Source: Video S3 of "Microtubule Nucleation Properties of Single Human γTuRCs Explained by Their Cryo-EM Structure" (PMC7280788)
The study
The authors purify the human γ-tubulin ring complex (γTuRC) from HeLa Kyoto cells through a biotinylated, blue-fluorescent (mBFP) GCP2 subunit, attach it to passivated glass via NeutrAvidin, add tubulin and film by TIRF microscopy. They also study the structure of the complex.

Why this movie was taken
ΓTuRC was attached at low density (27 pM used for immobilization) so that single complexes can be seen. No cells are present. Cyan is mBFP-labelled γTuRC; magenta is CF640R-labelled pig brain tubulin (20 µM in total, a small fraction labelled). The two side-by-side panels appear to be two separate examples. Tubulin was imaged about every 1.8 s with a 100x objective at 33°C; mBFP was imaged only every 10th frame and those images were merged, so cyan may not give frame-by-frame information. The printed clock runs from 00:00 to 03:02 (apparently min:s); zero is 2 min after the sample was placed at 33°C. Scale bar 2 µm.

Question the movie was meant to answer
Where do microtubules appear relative to the γTuRC spots, and how does each microtubule end behave over time?

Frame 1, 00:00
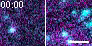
The γ-tubulin ring complex is the cell's main microtubule template: GCP proteins, GCP2 among them, hold about fourteen γ-tubulins in an open helical cone, and αβ-tubulin is thought to assemble on that surface. A new microtubule must otherwise pass through small, unstable oligomers, so at 20 µM tubulin elongation is favourable while spontaneous nucleation should be rare. In other work, γTuRC also caps the minus end, whereas the exposed plus end adds GTP-tubulin and can switch into rapid shortening. Anchoring the complexes by GCP2 tests both roles: whether microtubules start at γTuRC, and whether the end there stays put while the other grows or shrinks.

At this moment the complexes are in place but no microtubule is visible. mBFP-GCP2 marks one strong and one weaker γTuRC spot in the left example and several in the right, where the largest, brightest patches probably hold more than one complex. Labelled tubulin forms mostly a grainy haze of soluble or transiently surface-bound dimers. At the strong left spot, however, tubulin already stands clearly above that haze, while the bright mBFP patches on the right carry none. Chance background or bleed-through from mBFP is therefore unlikely, and a nascent stub or tubulin bound to the complex fits better. After two minutes at 33°C, these complexes have still not produced a resolvable microtubule, consistent with a slow, probabilistic nucleation step.

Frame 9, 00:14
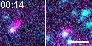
In both examples a γTuRC has now nucleated a microtubule, and each filament grows from one side only. In the left example, labelled tubulin extends from the strong mBFP-GCP2 spot within about 5 s, and the filament reaches roughly 1.3 µm by 00:14. This favours a nascent stub as the source of the tubulin overlap noted at the start. In the right example a microtubule emerges from one of the smaller spots and lengthens more slowly, to about 0.8 µm.

The near end stays at γTuRC while the far end advances, so tubulin is probably adding at a free plus end while the complex holds and caps the minus end. A preformed filament landing there is less likely, given the gradual lengthening. The left microtubule's fast appearance may partly reflect its swinging into the thin illuminated layer, since its diffuse, shifting free part suggests that it is tethered only at its base.

The other γTuRC spots, including the brightest, show no filament, so nucleation remains stochastic, or some complexes are inactive.

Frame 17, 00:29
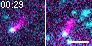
Both microtubules keep growing from their free ends while γTuRC holds the other end, with no tubulin signal extending beyond the complex. The left filament lengthens from about 1.3 to 1.8 µm, roughly 2 µm/min, a plausible plus-end rate at 20 µM tubulin. The right one reaches a similar length, so its slower start noted earlier may partly have been tilt out of the illuminated layer.

The right microtubule shrinks to a stub beside γTuRC at 00:23, yet spans about 1.5 µm at 00:27. Depolymerization and regrowth would require growth near 15 µm/min, so the free part more likely swung up out of the thin TIRF layer and returned. It then turns by about 30° within 2 s while its base stays put, supporting attachment only through γTuRC, with thermal motion pivoting the filament.

Neither filament shows convincing catastrophe, and the other γTuRC spots still have no visible microtubule.

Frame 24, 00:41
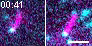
The right-hand microtubule elongates briskly at its free end while γTuRC holds the other. It lengthens from about 1.7 to 2.2 µm in 12 s, nearly 3 µm/min, as expected of GTP-tubulin adding at a plus end, although some of the gain may come from the filament lying flatter in the illuminated layer. No tubulin extends behind the complex, so its minus end is probably still capped. The growing tip now nears another γTuRC spot that was there before it arrived, so their proximity is probably chance. This filament also holds a steadier direction than before, perhaps because it lies closer to the glass.

The left microtubule swings back and forth by about 20° between frames around its fixed base, so γTuRC anchors it firmly but leaves it free to pivot thermally. It dims and seems to shorten at 00:32-00:36, then regains about 0.3 µm within 2 s, too fast for growth; tilting out of the thin illuminated layer fits better. Its net growth is therefore uncertain. Neither filament shows catastrophe, and the other complexes remain without visible microtubules.

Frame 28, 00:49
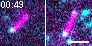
The γTuRC-anchored microtubules are still growing at their free ends. The right filament gains roughly 0.3 µm in 8 s, 2.5-3 µm/min, close to the rate of the previous interval, and no tubulin extends behind its complex, so the minus end still appears capped. Its tip now overlaps the γTuRC spot it had been approaching. Because that spot was there first and the tip reached it by elongating, this is probably chance overlap within the resolution limit. Whether the two have bound is unclear; a tip that stops growing or stays fixed there would suggest it.

The left microtubule swings by 20-25° between images, out at 00:43, back by 00:45 and out again by 00:49, around an unmoving γTuRC. It dims at 00:43 but spans about 2.2 µm afterward, so the earlier apparent shortening was not lasting and modest net growth is now better supported. Its bowed outline and faint fringe near the tip are probably motion blur, since a 2 µm microtubule is too stiff to bend much thermally. No catastrophe or new nucleation is visible.

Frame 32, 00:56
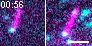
The plus ends continue to add tubulin, and the right-hand microtubule now settles part of the earlier question: its tip has grown past the γTuRC spot it had reached, by roughly 0.3 µm in 7 s (about 2-2.5 µm/min). That complex therefore has not captured or blocked the growing end. It now lies along the shaft, and since it was there before the filament, it did not start this microtubule. The filament's steady direction would fit a weak side contact there, but lying flat near the glass explains it equally well.

The left microtubule turns by about 35° between 00:54 and 00:56, its widest swing yet, while its base stays at the anchoring γTuRC. The attachment thus behaves as a flexible hinge, probably in the GCP2-biotin-NeutrAvidin link, driven by thermal motion. It spans about 2.2-2.3 µm at both angles, supporting modest net growth. Neither base has extended backward or receded, as expected of capped minus ends, and no other complex has nucleated visibly.

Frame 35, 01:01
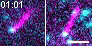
The growing ends probably continue to add tubulin, although only a small gain can be expected in 5 s. The right microtubule extends roughly 0.1-0.2 µm farther past the γTuRC spot on its path, near the measurement limit but compatible with the earlier 2 µm/min. Its direction stays within a few degrees, so the shaft remains close to the glass or is lightly held there; the spot still shows no effect on elongation.

The left microtubule pivots out, partly back, then out by about 20° between 01:00 and 01:01, while its base stays at γTuRC. This irregular reversal fits thermal motion about a flexible tether rather than directed movement. The filament now spans at least 2.4 µm, with a faint tip reaching perhaps 2.9 µm. That is too large a jump for growth alone, so the earlier 2.2 µm was probably an underestimate, from tilt or because the tip lay under the clock.

Both minus ends stay at their complexes, with no catastrophe or new nucleation.

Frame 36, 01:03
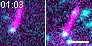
Thermal motion, not a change in assembly, dominates this 2 s step. The left microtubule pivots back by about 20°, undoing its last outward swing, while its base stays at the mBFP-marked γTuRC. A rod this long on a free hinge could diffuse through tens of degrees in that time, so no motor-like force is needed. Drag near the glass or some stiffness in the link probably limits the swing. The filament remains traceable for about 2.5 µm before its tip passes under the clock. It has therefore kept its length through the turn, but the fainter 2.9 µm estimate cannot be tested here.

The right microtubule keeps its direction, and its tip lies at most 0.1 µm farther past the γTuRC spot along its shaft. Growth near 2 µm/min would add only about 0.06 µm, so this is compatible with continued growth but does not prove it. Neither minus end has visibly moved from its complex.

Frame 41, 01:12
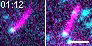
The right microtubule still advances at its free end, but more slowly. Its tip gains at most 0.2 µm in 9 s, about 1 µm/min, against the 2.5-3 µm/min seen before it passed the neighbouring γTuRC, while its minus end stays at its own complex. Its direction has hardly changed meanwhile. A tip tilting upward out of the illuminated layer, a real slowing of tubulin addition, or some effect of contact with the neighbouring complex could each explain this; that complex does not stop it outright.

The left microtubule holds its direction within a few degrees from 01:05 to 01:10, then pivots about 15° by 01:12 around the same γTuRC. A pause followed by release suggests that its distal part briefly touched the glass, although free diffusion could also pause by chance. Its gentle bow persists while it hardly swings, so motion blur alone, my earlier explanation, now looks insufficient; transient surface contact could bend it more than heat would.

With its tip clear of the clock, this filament spans about 2.8 µm, close to the 2.9 µm estimate from 01:01. The dimmer far end is probably tilted slightly upward. No catastrophe or new nucleation is visible.

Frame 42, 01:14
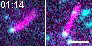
Thermal pivoting again accounts for most of this 2 s step. The left microtubule turns about another 10° in the same direction as its last swing, while its minus end stays at the mBFP-marked γTuRC. This further movement shows that any surface contact behind the earlier pause was temporary, but two steps in one direction are still expected of random motion. It keeps a length of nearly 3 µm, so the fainter, broader outer part is not evidence of plus-end loss. That part probably tilts up from the glass or blurs during exposure, since the tip of a pivoting rod moves fastest. The same slight bow remains after the turn, so contact with the glass is not needed to maintain it; its cause is unresolved.

The right microtubule holds its direction, and its tip advances at most 0.1 µm, compatible with continued growth but too little to measure a rate. Neither filament shows catastrophe.

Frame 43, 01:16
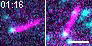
Thermal motion swings the left microtubule about 20° farther around its γTuRC anchor, while assembly shows no measurable change. This is the third consecutive turn in the same direction, about 45° since 01:10, but runs of this length are common in a random walk, and with only purified γTuRC and tubulin present a motor is unlikely.

The outer part of the filament, dim and broad at 01:14, is now narrow and nearly as bright as the rest, and the length is still about 2.9 µm. The polymer was therefore there all along, which strengthens tilt or motion blur as the cause of the earlier fading. The filament probably now lies flatter or moved less during the exposure. A slight bow remains, still unexplained.

The right microtubule's tip looks up to 0.2 µm shorter, but it was faint before and one frame cannot separate this from noise or tilt, so catastrophe is not established. Both minus ends remain at their complexes.

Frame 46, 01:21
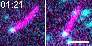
Thermal motion now carries the left microtubule back the other way around its γTuRC anchor. It barely turns in the first 2 s, then swings about 20° by 01:21, undoing much of its recent run of turns. This reversal supports free random pivoting rather than directed rotation. The minus end stays at the complex, and the filament now spans 3.4-3.5 µm, about 0.5 µm more than at 01:16. Plus-end growth near 2 µm/min would add only about 0.17 µm in this time, so most of the apparent gain probably comes from lying flatter in the illuminated layer.

The slight bow stays on the same side although the swing has reversed. Bending by drag should switch sides, so some intrinsic curvature of the microtubule is a better guess.

The right microtubule stays near 3 µm, and its visible tip has hardly advanced since 01:03. It does not retreat either, and depolymerization at typical rates would have removed much of a micrometre, so the possible shortening at 01:16 was probably noise or tilt. Either its plus end has paused, or a growing tip is tilting up and out of view; the images cannot yet say which.

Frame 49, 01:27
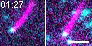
The right microtubule's plus end now comes back into view after about 20 s of almost no visible advance. Its visible length jumps by roughly 0.4-0.5 µm in 2 s at 01:23, too fast for assembly, and its faint tip lies about 3.5 µm from γTuRC by 01:27. A tip that had kept growing while tilted up and now lies flatter fits best, and it strengthens the case that the apparent shortening at 01:16 was not catastrophe. From 2.2 µm at 00:41, the average is about 1.7 µm/min.

In that same 2 s step the filament turns by about 5°, taking its shaft from roughly 0.2 to 0.4 µm from the γTuRC spot beside it. That complex is therefore not holding it lastingly. The coincidence would fit a temporary side contact that had kept the outer part tilted and then let go, but one chance rotation could also flatten and turn the filament together.

The left microtubule barely turns until 01:25, then pivots about 15° by 01:27. It spans at least 3.4 µm, and its tip may leave the field, so growth is likely but not measurable. The bow stays on the same side. Both minus ends remain at γTuRC.

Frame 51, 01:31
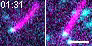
The plus ends probably keep adding tubulin, while thermal motion turns the left microtubule around its γTuRC anchor. That filament steepens by a few degrees at 01:29, then swings back about 12° by 01:31. The swing brings its faint tip back within view, at a length of about 3.6 µm. This supports the growth suspected earlier: from roughly 2.8 µm at 01:12, the average is about 2.5 µm/min, although tilt makes this rough. The bow stays on the same side, with much the same depth, in both swing directions. Drag should bend the filament opposite ways on opposite swings, so a curve that belongs to the filament or its attachment remains the better guess.

The right microtubule keeps its direction, and its faint outer end brightens and now reaches the edge of the field, at least 3.7 µm from γTuRC. Flattening into the illuminated layer probably adds to any new growth, whose rate can no longer be measured there. Both minus ends stay at their complexes, with no catastrophe.

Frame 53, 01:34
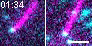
Thermal motion brings the right microtubule back toward the neighbouring γTuRC, undoing its 01:27 turn. Most of the roughly 5° swing is done by 01:32, and at 01:34 its shaft still overlaps that spot while its minus end stays at its own complex. The earlier separation rules out a lasting firm hold, but brief or weak rebinding is possible. The shaft runs straight past the spot, so nothing shows it being pulled there, and a random return explains the overlap equally well.

The left microtubule hardly moves until 01:32, then its lower half pivots about 5° around γTuRC while the outer part turns less, leaving the filament somewhat less bowed. A bow that varies this way argues against a fixed curve lying flat, although one slightly blurred image is weak evidence. Changing drag or surface contact could bend it, or an intrinsically curved filament could roll about its axis.

This filament spans about 3.7 µm, compatible with continued plus-end growth but too near the field edge to give a rate. Neither filament shows catastrophe.

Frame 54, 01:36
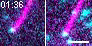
Thermal motion swings the left microtubule roughly 10° back around its γTuRC anchor. The lower half turns about 7° and the outer half about 11°, so the bow, a little shallower at 01:34, deepens slightly again on the same side as before. If the shaft were driven from its base, drag should make the tip lag, yet here the outer part turns at least as much, so simple drag fits poorly. The bend also looks larger than heat should produce in so short a microtubule. An intrinsically curved filament rolling on its flexible tether, or brief contact with the glass partway along, remains the better guess.

The right microtubule shifts by only a degree or two and still borders the neighbouring γTuRC, which neither confirms nor excludes weak contact. Both minus ends remain at their complexes. Both filaments now run out of the field, at least 3.5 µm (left) and 3.7 µm (right) from γTuRC, so plus-end growth cannot be measured, but no catastrophe has brought an end back into view.

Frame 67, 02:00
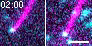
The left microtubule now pivots much less around its γTuRC anchor, an indirect sign that its plus end has kept growing out of view. Over 24 s it stays within roughly 10°, dipping back by 01:40, drifting out until 01:52, then returning slightly, whereas earlier it swung 20-35° within seconds. Rotational diffusion of a rod falls with about the cube of its length, so growth from 2 to nearly 5 µm could slow it about tenfold; contact of the unseen outer part with the glass could also restrain it. The bow persists on the same side throughout, becoming at most slightly shallower by 02:00. A curve that outlasts so quiet a spell is not caused by swinging.

The right microtubule shifts about 5° onto the neighbouring γTuRC by 01:43, stays centred on it until about 01:54 and has moved roughly 0.2 µm off by 02:00. Any binding there is weak and reversible, and a chance dwell is equally possible. Both minus ends stay at their complexes, and no shrinking end reappears.

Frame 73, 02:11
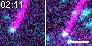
Thermal pivoting resumes in the left microtubule after a quiet spell, while its minus end stays at γTuRC. Until 02:09 its direction wavers by only a few degrees and its bow is a little shallower than before. By 02:11 it has swung about 12° in roughly 2 s, moving the shaft about 0.6 µm sideways where it leaves the field. The unseen outer part therefore was not lastingly stuck to the glass; brief contact that then let go remains possible. Slower diffusion of a longer filament still fits, since it makes large swings rarer without abolishing them, but the restricted movement noted at 02:00 is now weaker evidence for continued growth.

The right microtubule changes direction by only a few degrees and stays about 0.2 µm beside the neighbouring γTuRC, never clearly settling on it, which gives no support for firm binding. Both minus ends show no recession or outgrowth beyond γTuRC, consistent with capping. Neither plus end shrinks back into view, so any catastrophe has not shortened the visible part.

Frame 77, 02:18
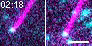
Thermal motion returns the left microtubule around its γTuRC anchor, undoing most of its 02:11 swing. It turns about 6° in the first 2 s, hardly moves until 02:16, then turns about 3° more, shifting the shaft by roughly 0.45 µm in all where it leaves the field. This reversal again fits a flexible tether, and the short pause needs no surface contact. The bow stays on the same side but becomes visibly shallower, close to half its depth before 02:00. It flattens while the shaft is held at γTuRC as before, so a permanent curve lying flat in the image does not explain it; an intrinsically curved filament rolling about its axis, or changing contact with the glass beyond the field, still could.

The right microtubule keeps its direction within a few degrees and stays about 0.2 µm from the neighbouring γTuRC, so binding there remains unproven.

Both minus ends stay at γTuRC. Both plus ends are still out of view: since uninterrupted depolymerization typically removes 10-20 µm/min, a long shrinkage beginning much earlier should have reached the visible part by now. Neither continued growth nor a recent catastrophe can be tested.

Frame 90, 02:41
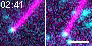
Both microtubules make slow thermal turns about their γTuRC anchors, with no sign of disassembly. The left one changes direction by only a degree or two between 02:21 and 02:29, then drifts outward about 6-7° by 02:41. Its bow, already shallow, disappears by about 02:31, and the visible part is then almost straight. The loss argues against a fixed in-plane curve; rolling of a curved filament or changing surface contact remains possible.

The right microtubule turns about 2-3° in the same direction over nearly the same seconds, bringing its shaft from roughly 0.2 to 0.3 µm from the neighbouring γTuRC, which again gives no sign of a hold there. The shared timing could be chance or, if both examples share one chamber, weak flow.

Both minus ends stay at γTuRC, as expected of stable caps. At least 3.9 µm of left filament is visible, slightly above the 3.7 µm at 01:34, which modestly supports plus-end growth. Sustained shrinkage at typical rates would have removed 4-8 µm in 23 s, so a lasting catastrophe just before 02:18 is now unlikely; a very recent one is not excluded.

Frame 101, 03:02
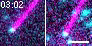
The γTuRCs still hold both minus ends after three minutes, and the microtubules now make only small thermal turns. The left filament returns about 3° by 02:49, then wavers by a degree or two, and its visible part stays straight. The right one changes little until about 02:58, then turns roughly 2-3° toward the neighbouring γTuRC, still about 0.25 µm from its centre and without evidence of binding. Because these turns occur at different times, the shared flow suggested at 02:41 now looks less likely.

Neither minus end recedes or grows backward, which supports capping, although a slow, sub-resolution exchange is not excluded. About 3.8 µm of each filament remains visible up to the edge of the field, so sustained shrinkage has not reached this part; the plus ends are out of view, and their growth cannot be followed. Both shafts keep nearly the same tubulin signal, as expected of intact polymer lying close to the glass. No other γTuRC spot has nucleated a visible microtubule, so activity in these examples remains sparse.

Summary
The γ-tubulin ring complex (γTuRC) is thought to template microtubules by presenting a ring of γ-tubulins on which αβ-tubulin assembles. At 00:00, mBFP-GCP2 marked several surface-bound complexes, with no resolvable filament but with tubulin already at the left spot that then nucleated. By 00:14 one microtubule had emerged from one γTuRC spot in each example. Each then lengthened at its far end at roughly 2 µm/min on average, although tilt out of the thin illuminated layer sometimes hid tips and mimicked shortening (00:23, 01:16). The right filament gained nearly 3 µm/min until 00:52, almost stopped advancing visibly by 01:03-01:21, then jumped by about 0.4 µm at 01:23. The left filament reached about 2.2 µm by 00:56 and 2.9 µm by 01:16; both ran out of view by about 01:36. Throughout, the near end stayed at γTuRC while the filament pivoted about it, most widely on the left (up to about 35° in 2 s), as expected of thermal motion on a flexible tether. The left swings became mostly smaller and rarer later. At 03:02 both bases were still held. I saw no convincing catastrophe and no other spot producing a visible microtubule.

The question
Microtubules appear at γTuRC spots: both began at an mBFP-GCP2 signal (00:00-00:14) and lengthened gradually, which favours nucleation over capture of preformed filaments. The γTuRC-bound end neither grew backward nor receded through 03:02, so it behaves as a stable, probably capped, minus end; in other work γTuRC stays on microtubules it nucleated for tens of minutes [PMC9930161]. The free end grew, as expected of a plus end (00:14-01:31). The movie answers location and near-end behaviour clearly for these two examples, and far-end behaviour only partly: after about 01:36 both tips are out of view, so later growth or brief catastrophe is untested. Polarity is inferred, and two chosen examples cannot establish frequency or show that each spot is a single complex.

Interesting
1. Most γTuRC spots, including the brightest patches, produced no visible microtubule. Nucleation may be rate-limited by a slow step, such as closing an open ring, or many complexes may be inactive. The observation is firm, the cause is open, and the sample is tiny. Longer recordings of many single complexes, varying tubulin or adding activators, would separate slow from dead complexes.

2. The right microtubule grew past a neighbouring γTuRC (00:56). Its visible tip then slowed, and it jumped forward in the same 2 s step in which the shaft moved off that spot (01:23). Later the shaft settled on the spot (01:41-01:54) and left again. A weak side contact that tilted the filament could explain this, but chance is equally likely. Dwell times could be compared with those at mBFP-only spots or empty positions.

3. The left microtubule bowed to the same side, whichever way it swung, until about 02:00; the bow then faded and was gone by about 02:31. A curved filament rolling on its tether, or changing surface contact as it lengthened, could explain this; my confidence is low. Faster imaging with sparse lattice marks to report rolling, repeated on different passivated surfaces, could distinguish them.

